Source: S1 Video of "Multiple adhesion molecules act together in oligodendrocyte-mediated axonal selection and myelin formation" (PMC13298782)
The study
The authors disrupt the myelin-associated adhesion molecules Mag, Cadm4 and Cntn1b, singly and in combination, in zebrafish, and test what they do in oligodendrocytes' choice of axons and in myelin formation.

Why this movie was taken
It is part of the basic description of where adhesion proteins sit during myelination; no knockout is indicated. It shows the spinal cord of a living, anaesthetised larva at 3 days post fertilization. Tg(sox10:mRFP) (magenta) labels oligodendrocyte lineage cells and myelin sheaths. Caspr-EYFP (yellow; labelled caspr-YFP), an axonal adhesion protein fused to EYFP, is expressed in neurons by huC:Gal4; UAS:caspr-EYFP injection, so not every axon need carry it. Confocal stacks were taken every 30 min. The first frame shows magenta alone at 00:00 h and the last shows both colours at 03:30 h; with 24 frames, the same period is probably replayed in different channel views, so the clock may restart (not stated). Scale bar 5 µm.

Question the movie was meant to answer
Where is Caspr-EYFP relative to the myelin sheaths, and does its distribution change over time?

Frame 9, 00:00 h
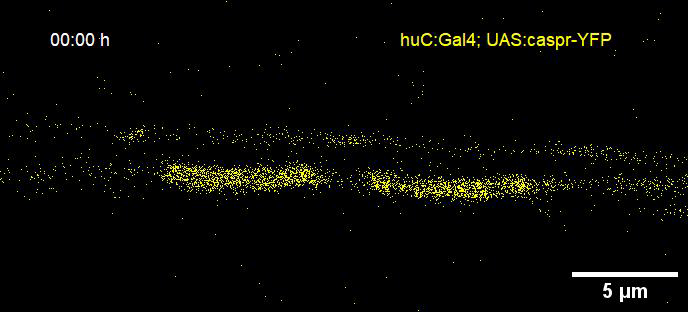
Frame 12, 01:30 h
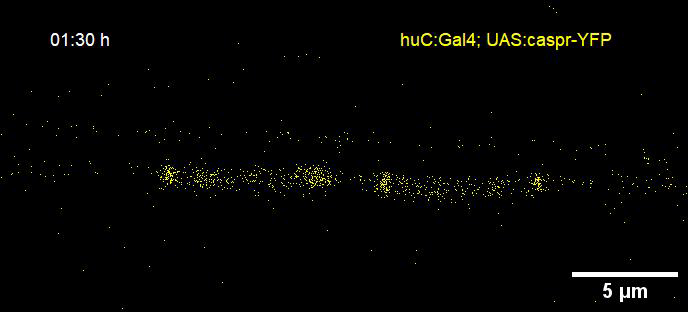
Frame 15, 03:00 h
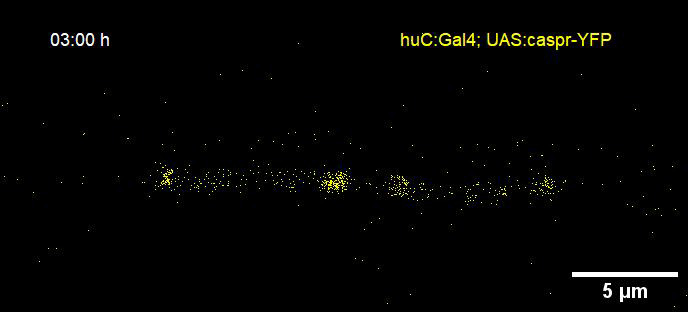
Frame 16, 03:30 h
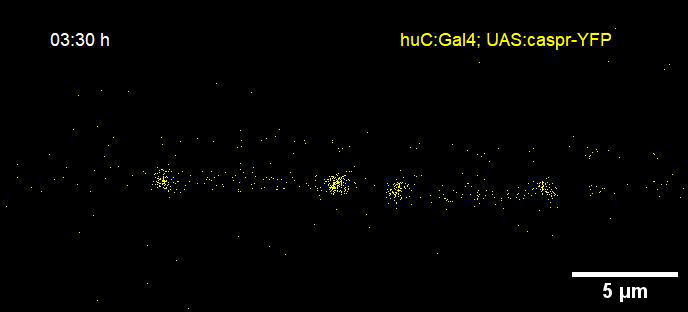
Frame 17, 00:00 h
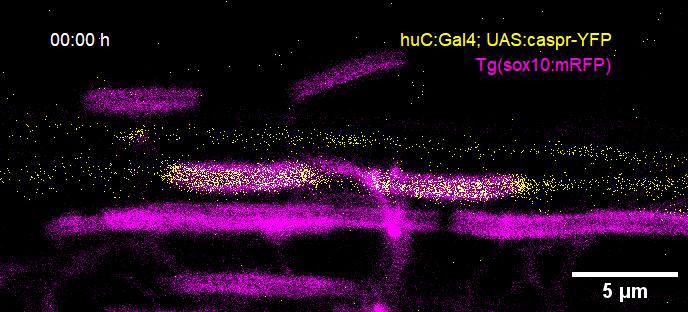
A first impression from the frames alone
Caspr goes from filling the wrapped stretches to marking all four ends within one 30-minute interval. At 00:00 h both sheathed stretches are filled with Caspr-EYFP, with no clear end excess. By 00:30 h all four ends stand out together, and they persist to 03:30 h while the internodes and the bare axon fade. Caspr is known to be paranodal at maturity, but near-synchronous sharpening at four ends of two sheaths is abrupt. Ends that hold about half their signal need retention or replenishment if bleaching is uniform. The main alternative is that the speckled display was near its ceiling at 00:00 h and hid end enrichment already present, so the first bleaching step only revealed it. The later gain of about a third at the left inner focus is harder to explain that way.

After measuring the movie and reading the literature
Adhesion protein Caspr gathers at myelin sheath ends
On one nerve fibre of a living zebrafish, the adhesion protein Caspr at first fills two young myelin-wrapped stretches almost evenly, then becomes concentrated at their ends (clearly at three of four within half an hour and at all four within an hour), a shift the source paper itself reports.

The tests that would settle cause could not be run: no raw stacks, no recovery after bleaching, and no second Caspr movie. What follows concerns four ends of two sheaths on one axon in one fish.

Caspr is an axonal adhesion protein that in mature nerve sits at paranodes, where a myelin sheath ends. The first reader saw it fill both wrapped stretches at 00:00 and mark all four ends at 00:30, and worried that a saturated display had hidden earlier enrichment.

The shift is visible and measurable. The yellow channel is near-binary dots from photon-counting images, so dot density is a usable signal. Ends are 1.05-1.23 times as dense as internodes at 00:00, 1.5-2.7 times at 00:30 and 5.7-14.7 times at 03:30. A ceiling does not explain this, since only about 35% of pixels are lit at 00:00. Thinning the first frame to mimic bleaching fails to reproduce three of four ends at 00:30 and all four at 01:00; the right-outer end at 00:30 only equals the simulated maximum. Fixed windows, chosen without searching for the densest patch, agree at the three ends they could measure.

The stronger wording does not hold. Faint clumps exist at the end sites at 00:00. Enrichment continues to rise for three hours, and the share of sheath signal in the ends rises only 6-8 points in the first step, then to about 70%. Absolute signal falls at every end in that step, and the right-outer end fades as much as bare axon. The late gain at the left-inner end is not robust.

Bleaching is heavy: internodes fall to about 0.4, bare axon to about 0.5 and a neighbouring Caspr-positive band to 0.36 in the first step, against 0.73 for myelin fluorescence. Much internodal dimming is therefore probably bleaching. If bleaching is uniform, the ends must retain or regain fluorescent protein; that is inference. Flow from the internode, capture from bare axon, new delivery, and relocation provoked by light are not separated.

The source paper reports the result: initial internodal localization, then 'rapid relocation to pre-assembled paranodes'. S1 Fig D shows this axon, and S1 Fig E shows paranodal localization rising with age. Earlier zebrafish work placed Caspr-YFP at paranodes, and lateral diffusion feeds nodal clusters in peripheral nerve. This check adds that neither a ceiling nor simple thinning accounts for the movie's main message, and that the change is more gradual than it looks.

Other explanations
1. Display ceiling hid existing enrichment. Against: p 0.34-0.39 at 00:00; thinned frame 9 stays at 1.07-1.25 on average. For: faint clumps at end sites at 00:00, and right-outer at 00:30 is compatible with thinning. Weak early enrichment is likely; as the main cause about 8%.
2. Unequal bleaching with end molecules protected. For: absolute signal falls everywhere, so protection alone could give relative enrichment. Against: the excess of end over internode rises in the first step (lambda 0.04, 0.10, 0.03, 0.02 to 0.22, 0.29, 0.16, 0.08), which loss alone does not give if density reads as light. Not tested by recovery experiments. About 7%.
3. Focus or z-range shift between the first two stacks. For: yellow drops x0.36-0.49 while mRFP drops x0.73. Against: maximum projection, similar mRFP sheath outlines, ratio still rising to 03:30. About 5%.
4. Imaging light triggers or speeds relocation (a cause, compatible with real enrichment). The change coincides with the heaviest fading; Methods describe 15 h recordings but the clip is 3.5 h, so the true start is unknown. The age series shows relocation need not depend on time-lapse. Untested; about 15% as a contributor.

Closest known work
Nearest: PMC13298782 (source, opened): same movie, same claim, figure and age series. Left as new: only the intensity check and the finding that enrichment is gradual after the first step.
PMC6805957 (opened): caspr-YFP in zebrafish neurons is paranodal; the passages read do not describe relocation.
PMC5387178 (opened): mouse Caspr-GFP at tips of converging oligodendroglial processes, needing cytoskeletal anchorage; the passages read do not follow an internode-filled stage live.
PMC8289411 (opened): Nfasc186 reaches early nodal clusters and heminodes by lateral diffusion and becomes less mobile; different protein, peripheral nerve.
PMC9299063 (review, opened): paranodal Caspr complex and 4.1B anchorage.
'Differential clustering of Caspr by oligodendrocytes and Schwann cells' is recalled from memory; searched, not found in open literature, untested.

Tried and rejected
- Pixel saturation at 00:00: rejected.
- Bleaching-only revelation: rejected for 3 of 4 ends at 00:30 and all four at 01:00.
- Display threshold of 1-8 photons: reduces the size, not the direction.
- Best-window bias: fixed windows agree for three ends; the edge finder failed at the right-outer end.
- Dot brightness as a hidden photon count: uninformative, nearly the same everywhere.
- mRFP bleed-through: rejected.
- Late gain of a third at left-inner: not upheld, depends on window and start frame.
- Synchrony of all four ends in one interval: not established.

